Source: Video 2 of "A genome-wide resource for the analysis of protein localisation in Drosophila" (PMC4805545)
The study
The authors build a library of Drosophila genes tagged with GFP at the C-terminal end of the protein, carried on large genomic clones that include most of each gene's own regulatory DNA. They put many of these into flies as an extra gene copy and image the tagged proteins in several tissues and stages.

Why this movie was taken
To try live light-sheet (SPIM) imaging on a transcription factor rather than an abundant structural protein. The embryo carries Gsb-GFP (line fTRG58), a tagged copy of the homeobox transcription factor gooseberry, and Histone-2A-mRFPruby, which labels all nuclei. Top panel: Gsb-GFP alone, in white. Bottom panel: merge, Gsb-GFP green and nuclei red. The view is a lateral section of the head, anterior probably to the left (as in the related figure), starting at stage 10. One stack every 7 min; the printed clock (hh:mm) runs from 00:00 to 04:19. Scale bar 50 µm according to the caption.

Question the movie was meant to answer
Where and when is Gsb-GFP detectable in the living embryonic head, and can cells carrying it be followed over time?

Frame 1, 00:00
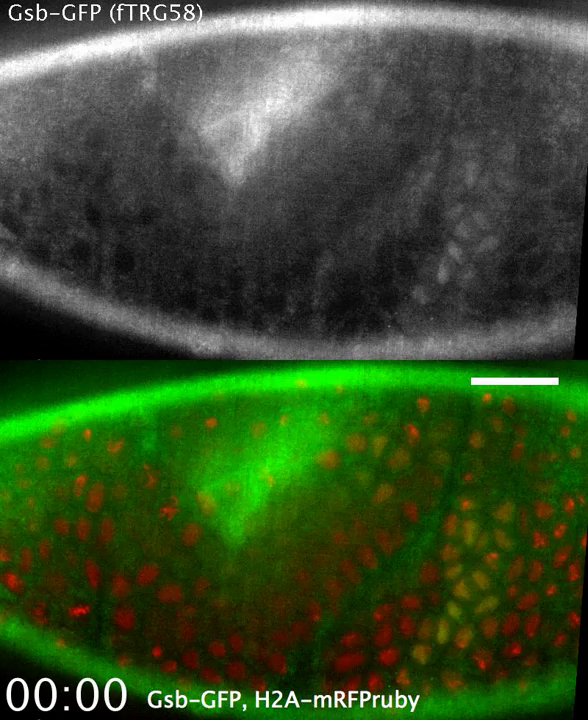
The head ectoderm of this stage 10 embryo is already patterned, and one band of its cells contains Gooseberry (Gsb). Gsb is a Pax-family transcription factor with a paired domain and a homeodomain. From other work, it acts in segmental stripes of ectoderm, where it helps maintain *wingless* expression and gives neuroblasts their row identity. The tagged extra copy reports protein made under mostly native regulatory DNA, so the movie asks which head cells accumulate Gsb, when, and whether they can be followed as the head reshapes.

Gsb-GFP now fills a patch of nuclei a few cells wide, running dorsoventrally just behind an oblique furrow. Its overlap with H2A-mRFPruby fits a nuclear DNA-binding protein; neighbouring nuclei carry H2A with little or no GFP, so expression is spatially restricted. The patch is probably a gnathal segment stripe, but one frame cannot settle which. The diffuse wedge in the dorsal head does not follow nuclei and is probably yolk autofluorescence, as the bright rim probably is from the vitelline membrane; neither should be read as Gsb.

The head is still proliferating: some anterior cells have compact, irregular or bar-shaped chromatin, consistent with mitosis, among rounded interphase nuclei. Any tracking must therefore cope with divisions as well as movement.

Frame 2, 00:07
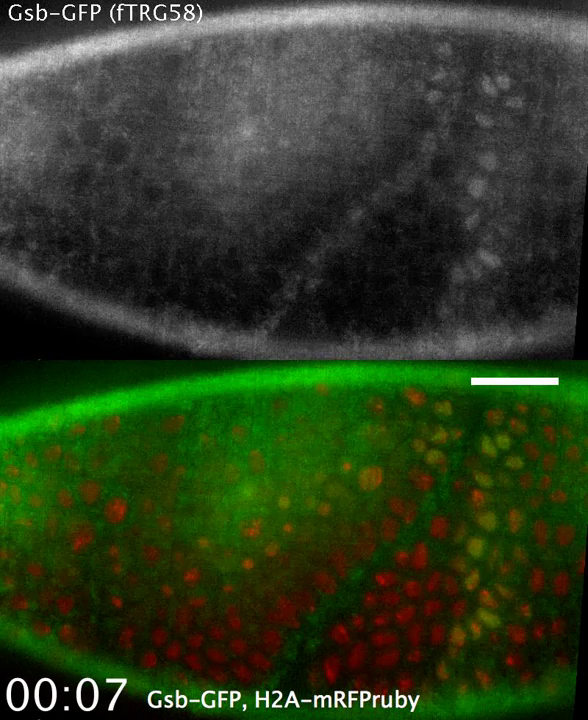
Gsb is present in two groups of head cells, not one. The main stripe behind the oblique furrow can now be followed as a line of GFP-positive nuclei reaching almost to the dorsal edge, and a smaller dorsal cluster lies in front of the furrow. This corrects the earlier "one band", and suggests that the two groups belong to different segmental or head territories.

The expression domain probably did not grow this much in 7 min, because GFP needs time to be made and to mature. The H2A-labelled nuclei have changed arrangement across the whole head and the diffuse dorsal wedge has largely gone, so the section probably now cuts a different tissue level, through embryo movement or a shift in focus. The wedge's loss, while nuclear GFP persists, fits its reading as yolk.

The earlier irregular mitotic-looking figures cannot be matched to daughters. With such shifts, 7 min sampling lets the stripe be followed more securely than single cells.

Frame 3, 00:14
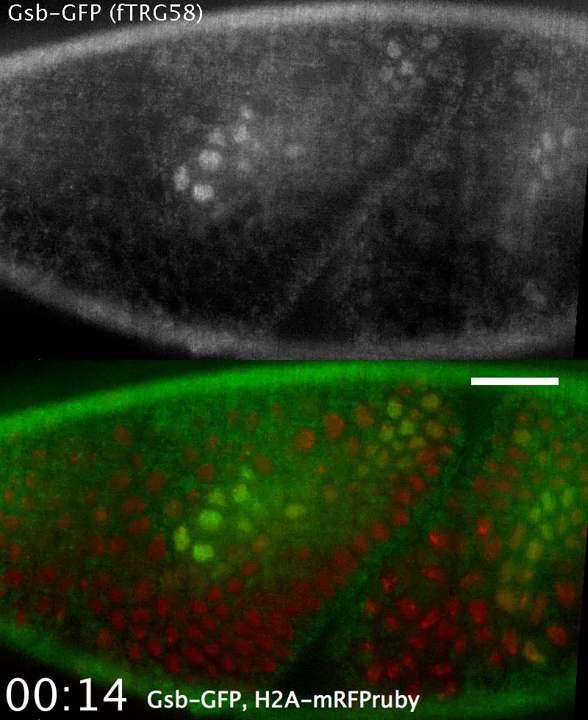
Gsb is present in at least three head territories, so "two groups" was too few. Well anterior to the furrow, about half a dozen strongly Gsb-GFP-positive nuclei now form a tight cluster, with dimmer ones on its posterior side. From other work, *gsb* is also expressed in pregnathal head ectoderm and brain neuroblasts, so these are probably antennal or intercalary cells. Their large nuclei might suggest neuroblasts, but lineage is not visible here.

These cells probably did not switch Gsb on between stacks: synthesis and GFP maturation could hardly take nuclei from background to the brightest in view in 7 min. H2A-labelled neighbours are again rearranged, which favours the embryo rolling or the section cutting another level.

The dorsal cluster in front of the furrow persists, with more positive nuclei. Behind the furrow, the positive nuclei lie much farther posterior, while the furrow itself moved little. They could be the same stripe cut elsewhere, or another stripe, so its identity is less secure than I suggested.

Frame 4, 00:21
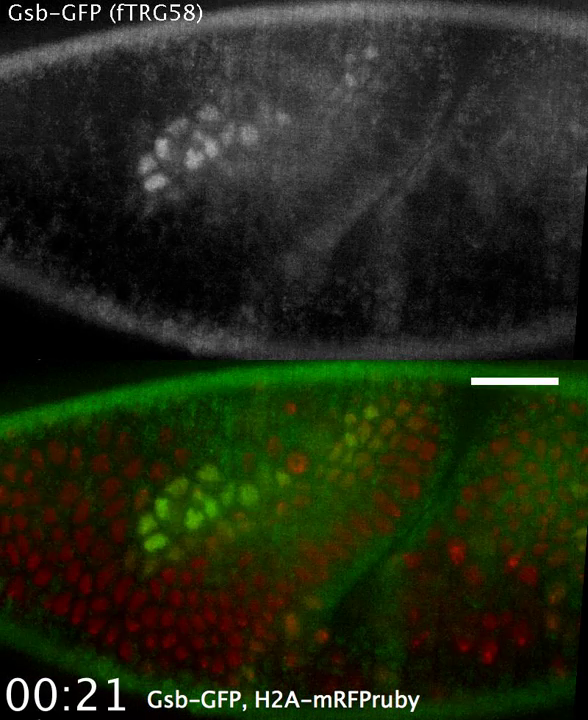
The anterior head cells hold their Gsb between stacks, making this the first domain that can be followed with some confidence. About ten nuclei now carry clear Gsb-GFP, in two rough rows trailing posteriorly and dorsally, against roughly half a dozen before. The brightest look about as bright as at 00:14, so the extra members were probably already expressing and have come into the section; division could add some, but I see no mitotic figure that links a parent to daughters.

This cluster and the dorsal one in front of the furrow have both shifted anteriorly by roughly 25 µm, while the dorsal part of the furrow has hardly moved. Several micrometres per minute is fast for ectodermal cells rearranging, so the embryo is probably rolling through the section. The stripe behind the furrow has almost left view, probably for the same reason: nuclear Gsb would hardly be degraded so completely while the other domains persist.

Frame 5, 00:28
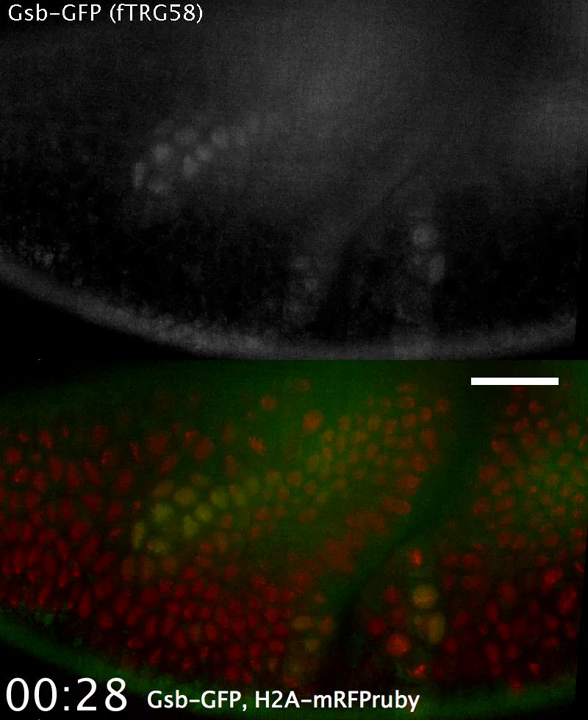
The anterior head cells keep Gsb, and for the first time individual cells can be provisionally matched between stacks: the two rows of GFP-positive nuclei keep much the same neighbour order and move only a few micrometres. Their lower GFP signal is probably not Gsb loss, because the vitelline rim dims too, pointing to changed imaging or display scaling. For the same reason, the fading of the dorsal cluster into diffuse haze does not show that those cells switched Gsb off.

Gsb is also visible in ventral cells on both sides of the furrow: a few dim nuclei in front and two large, rounded nuclei behind. These may belong to separate gnathal stripes, and their return to view supports sectioning rather than degradation as the reason the posterior signal vanished. The two large nuclei could be neuroblasts or cells preparing to divide. Compact, irregular H2A figures nearby and dorsal to the anterior cluster suggest mitoses, but no division can be followed.

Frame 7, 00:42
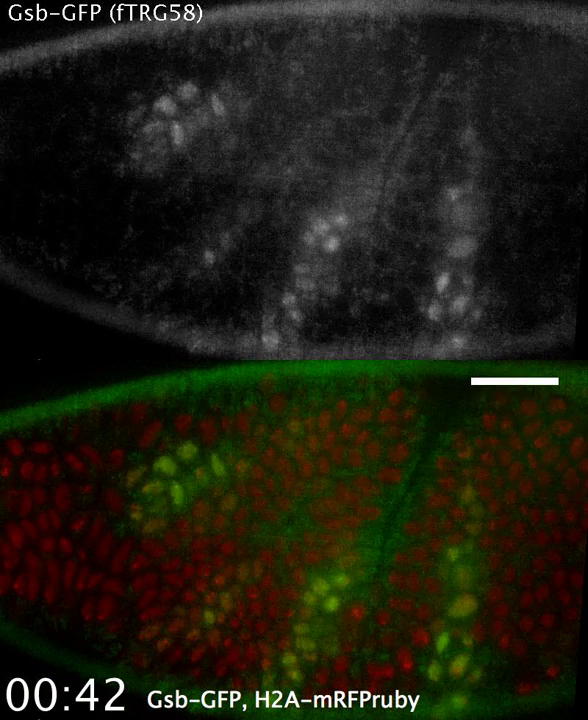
Gsb now marks two separate stripes of ectoderm, one on each side of the furrow, confirming what the few dim ventral nuclei at 00:28 only suggested. Each extends dorsally from the ventral edge, with largely Gsb-negative cells between them, as expected if neighbouring gnathal segments each express *gsb*; which segments remains a guess. A fourth group lies between the anterior cluster and the front stripe: a loose oblique line of about a dozen dim nuclei with one brighter one, some of them already visible at 00:35.

The dorsal vitelline rim brightened along with the nuclei, so restored imaging and a better-placed section explain much of the gain; new synthesis cannot be excluded.

The anterior cluster keeps its Gsb and regains its brightness, but it does not stay in place: over the two stacks it moves about 15 µm dorsally and nearly 10 µm anteriorly, while its ordered double row bunches into a rounder group. Continued rolling would explain this, and tissue movement may contribute.

Behind the furrow, a few Gsb-positive nuclei are about 12 µm across, two to three times the area of most neighbours, like the two large ones at 00:28. They could be cells preparing to divide, or neuroblasts. Smaller positive nuclei lie beside them and some could be recent daughters, but no parent can be matched to a pair.

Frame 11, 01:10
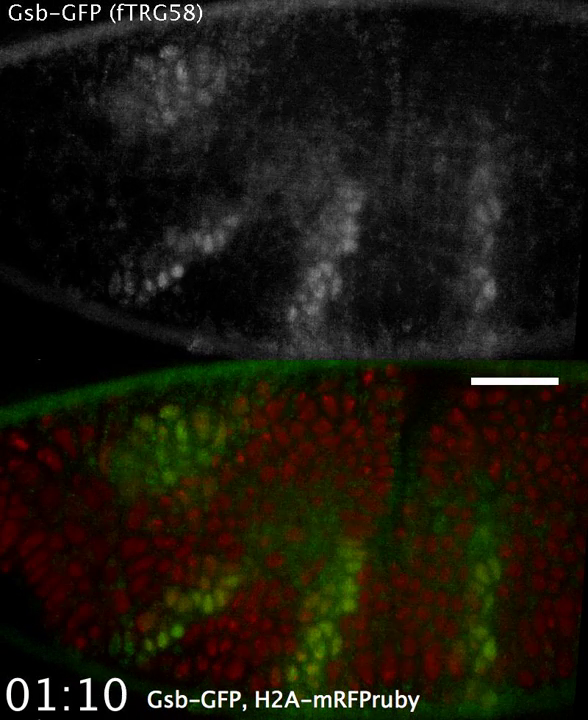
Cells of the front oblique row are probably building up Gooseberry, making a third ectodermal stripe between the anterior cluster and the stripe ahead of the furrow. The row was already an almost continuous file of dim nuclei by 00:49, and the number of positive nuclei changed little afterwards. What rose was their Gsb: the ratio of Gsb-GFP to H2A roughly doubled between 00:42 and 01:10, while it changed by only about a tenth in the two stripes beside the furrow, and the vitelline rim did not brighten. A general imaging change therefore cannot explain it, although a better section through this one row could still contribute.

Gsb-positive cells also divide. Behind the furrow at 00:49, two cells show a compact H2A figure about 5 µm across, with GFP spread evenly around it instead of following the chromatin. This fits mitosis, with Gsb released into the cell when chromosomes condense. The large Gsb-positive nuclei seen there at 00:42 give way by 01:03 to a file of smaller ones, as division would produce, though no daughters can be matched to a parent.

The flanking stripes persist as narrow files, with Gsb-poor cells between them. If the furrow is the cephalic furrow, antennal, intercalary, mandibular and maxillary identities would fit from front to back, but that is a guess without a segment marker. The anterior cluster has moved about 20 µm dorsally as the furrow became more upright, so morphogenesis or slow rolling moves the domains while each keeps its Gsb.

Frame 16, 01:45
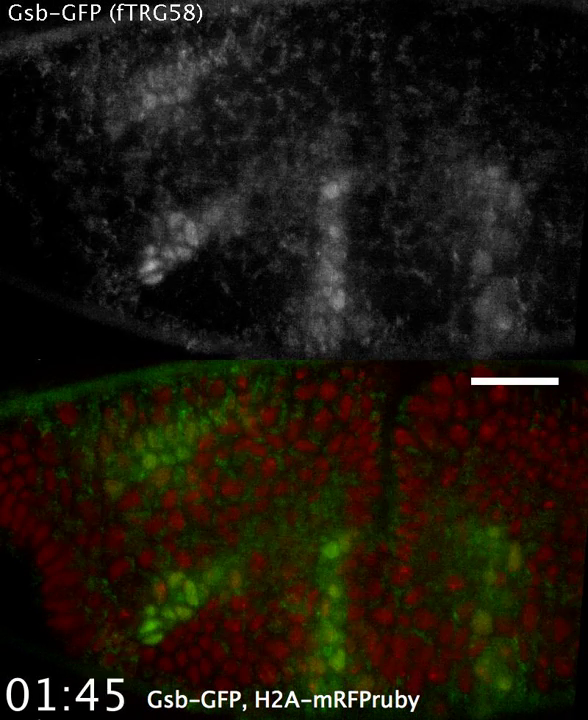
The head ectoderm is being reshaped around Gsb domains that stay switched on. The front oblique row has shortened into a compact wedge, two to three nuclei wide, and its anterior tip has drawn back from the ventral edge. The stripe just in front of the furrow has turned upright, its ventral part moving posteriorly by nearly 20 µm while its dorsal end moved slightly anteriorly. These opposite shifts, gradual over half an hour, are not a simple slide of the whole embryo. Local tissue movement, perhaps early bulging of head segments, probably contributes, though a tilting or deeper section could mimic it.

The wedge's Gsb-positive nuclei look larger and are well separated. Delaminating neuroblasts would fit, but so would a different depth, and no cell is seen leaving the epithelium.

The stripe behind the furrow and the anterior cluster have blurred, but neither is lost. Patchy signal between nuclei has increased across the head, including Gsb-poor territory; it is probably autofluorescence or display scaling, not Gsb leaving nuclei.

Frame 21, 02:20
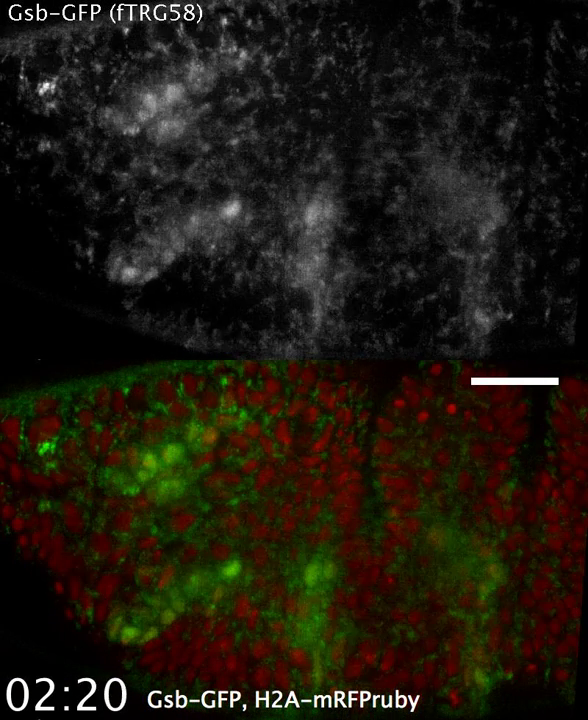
Gsb expression persists in all four territories, and the front stripe again forms a continuous oblique row. Its tip has advanced about 20 µm anteriorly, while its dorsal-posterior end gains sharp nuclei where there was only haze. The shortening I described at 01:45 was therefore probably mostly a change of tissue depth, not compaction. One bright nucleus at that end holds its place between the last two stacks, so short-term tracking is possible.

The anterior cluster regains bright, large nuclei, which supports continued expression there. Both stripes flanking the furrow blur and become narrow ventrally, although a few dorsal nuclei stay clear in the front one; the unequal changes argue for uneven sectioning over Gsb loss.

A second dorsal groove has opened behind the rearmost stripe since about 01:59. It could be a forming segmental furrow, but a fold or the neighbouring germ band would look similar. Bright anterior-dorsal specks do not match nuclei; they are probably autofluorescent material, perhaps cell debris.

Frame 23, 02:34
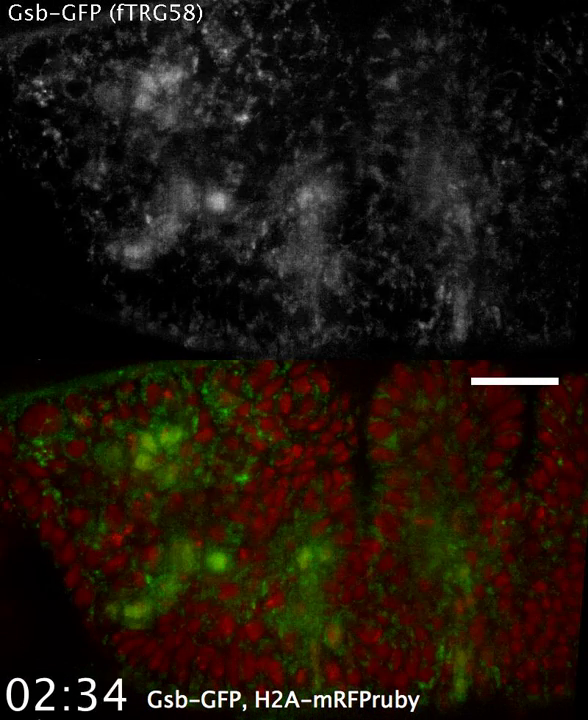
One Gsb-expressing cell can now be followed through successive stacks. The bright nucleus at the posterior end of the front row stays strongly GFP-positive while moving about 10 µm anteriorly and slightly dorsally. It changes from elongated to round, about 10–12 µm across, and separates more clearly from its hazier neighbours. A neuroblast or a cell rounding for mitosis could look like this, but I see no condensed H2A figure inside it and no delamination, so its identity stays a guess.

Gsb persists in all four territories as the head continues to reshape. The rear stripe moves anteriorly by roughly 10–15 µm and both grooves by less, while the anteroventral head margin recedes. These opposing shifts rule out simple sliding; early morphogenesis may contribute, but a deeper section is a strong alternative, especially since the grooves now appear as clearer clefts lined by elongated nuclei. The row's shorter, blurrier outline is therefore weak evidence for Gsb loss.

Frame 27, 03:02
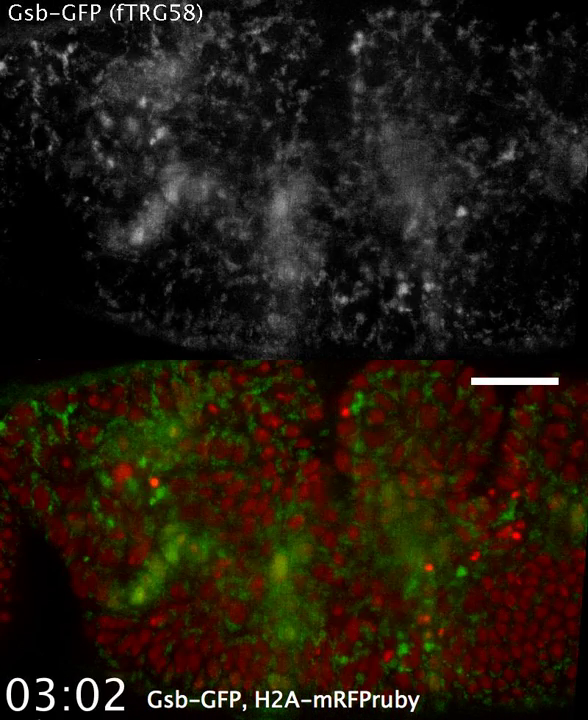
Some cells of the head are probably now dying. Small, round, very H2A-bright bodies, almost absent at 02:34, appear first singly and then in numbers, clustering at the base of the rear groove and along the rear stripe. Condensed apoptotic chromatin fits better than mitosis, because the bodies are compact dots smaller than neighbouring nuclei; in other work, embryonic apoptosis begins around stage 11. Nearby GFP-bright bodies do not match nuclei and may be autofluorescent debris, possibly engulfed, rather than Gsb.

Gsb persists in the front row and both stripes, while the anterior cluster fades to haze, through either depth or real loss. The tracked nucleus dimmed by 02:48 and then could not be identified, so its fate is unknown.

Stripes and grooves moved anteriorly together by about 15 µm, and a faint Gsb-positive patch, perhaps the next segmental stripe, entered behind the rear groove. Nuclei now also lie anterior to the anteroventral gap, so the "receding margin" may instead be a cleft, perhaps between labrum and gnathal tissue.

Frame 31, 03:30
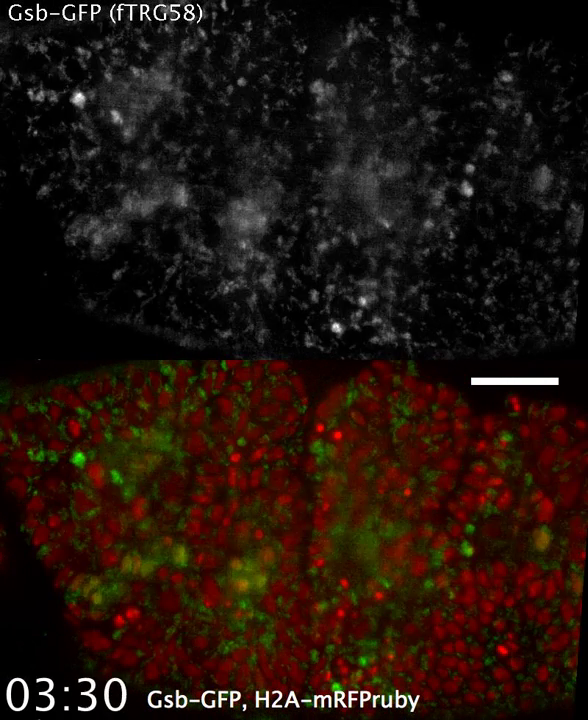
Gsb-positive cells are being carried forward with the head tissue, and some of them are probably dividing. The front row, both flanking stripes and the Gsb-positive patch behind the rear groove move anteriorly by about 15–25 µm, the furrow somewhat less. This mostly shared shift could be early movement of the gnathal segments or the whole embryo sliding. The posterior patch resolves into one bright, H2A-overlapping body that can be followed at each stack from about 03:09, supporting a further Gsb domain there.

In the front row at 03:23, two cells show GFP spread around a compact H2A centre; in one the H2A forms a short bright bar, like a metaphase plate. A similar bar lies in the GFP-positive patch ahead of the furrow. In interphase Gsb nuclei the two markers fall off together, so these cells are probably in mitosis, with Gsb released from condensed chromatin, as in the rear stripe at 00:49. Smaller, separate positive nuclei follow at 03:30, but no daughters can be matched.

One or two compact H2A-bright bodies persist beside the furrow for nearly half an hour, long for a mitotic figure, and they have no surrounding GFP cell body; this strengthens apoptosis. The stripe ahead of the furrow shrinks to a patch and the rear stripe blurs, so loss and sectioning remain inseparable.

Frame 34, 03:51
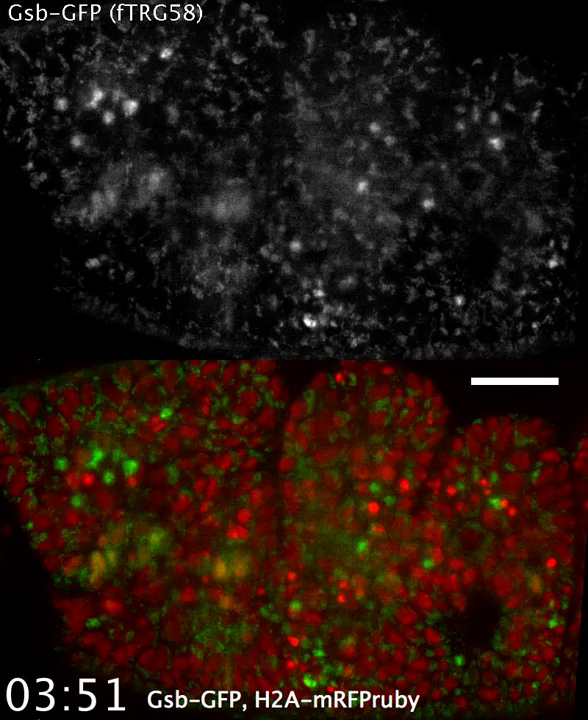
The gnathal region is probably being sculpted into segmental lobes: the tissue behind the furrow and the block behind the rear groove now have separate, rounded outlines, and both clefts have moved anteriorly by roughly 10–15 µm. A nucleus-free hollow opens progressively within the posterior block. It could be an invagination such as the salivary placode, or an internal space entering the section. It is already more than 20 µm across, broad for an early salivary pit, which in other work begins as apical constriction at one corner of a flat placode (PMC6089598).

Cell death probably continues. Behind the rear groove, two compact H2A bodies at 03:37 become a small cluster by 03:51, with a GFP-bright body beside it from 03:44, as if a phagocyte were handling corpses. In the anterior cluster's territory, about six GFP-bright bodies replace the haze, up from two. They carry little H2A, so they are probably debris rather than renewed nuclear Gsb.

Gsb itself persists in the front row and in two nuclei ahead of the furrow. One front-row cell at 03:44 again shows GFP spread around a condensed H2A figure, so Gsb-positive cells there are probably still dividing. The posterior Gsb-positive body cannot be tracked securely past 03:30: its likeliest match lies about 25 µm more ventrally.

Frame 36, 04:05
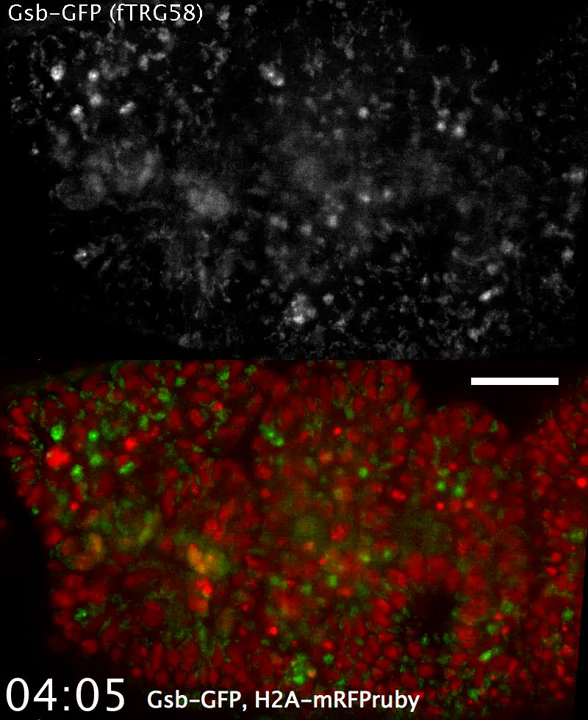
The posterior gnathal lobe and the tissue behind it continue to move forward, and the lobe probably narrows. The groove at its front advances by roughly 15 µm, while the hollow and the next groove advance by about 25–30 µm, over successive stacks. Unequal shifts argue against simple sliding and suggest compression or rolling of the lobes, though a changing section could narrow the lobe too. Nuclei now fan around much of the hollow, some pointing toward it. This favours an epithelial invagination such as the salivary placode over an unlined gap.

Gsb persists in the front row and the patch ahead of the furrow, where GFP still overlaps H2A. The stripe behind the furrow is too hazy and speckled to judge.

Corpse clearance probably continues. Compact H2A and GFP-bright bodies travel forward with the posterior lobe, and a ventral group of GFP-bright granules gathers into one rounded clump, as in a loaded macrophage, though nothing here marks macrophages. The anterior GFP-bright bodies rearrange between stacks, still fitting debris better than nuclear Gsb.

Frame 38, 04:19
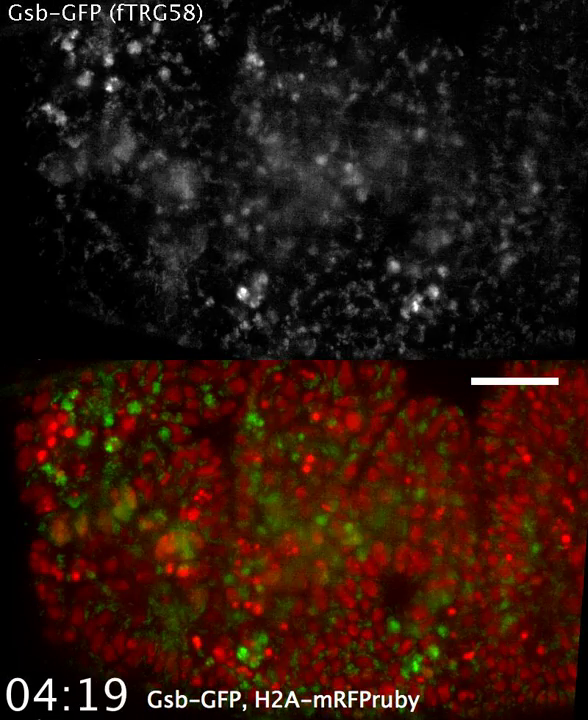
The posterior gnathal lobe keeps shortening from front to back. Its rear groove advances by about 20–25 µm over the two stacks and its front groove by about 10 µm, so the lobe narrows from roughly 50 to 40 µm. The rear groove becomes a narrow cleft faced by elongated nuclei, as expected where packed epithelium folds. The hollow moves forward and shrinks, its nuclei still around it; invagination could close such an opening, but so could a different depth.

In the front row and the patch ahead of the furrow, Gsb still overlaps H2A while both move anteriorly and dorsally. The patch looks weaker, through depth or real loss. Behind the furrow only a few positive bodies rise above the haze.

Cell death probably continues: compact H2A-bright bodies are more numerous in the anterior head and ahead of the furrow. The ventral granule clump persists and a second gathers below the hollow. Both travel with the tissue, so active macrophage migration is not shown.

Over four hours Gsb domains could be followed, but single cells only briefly.

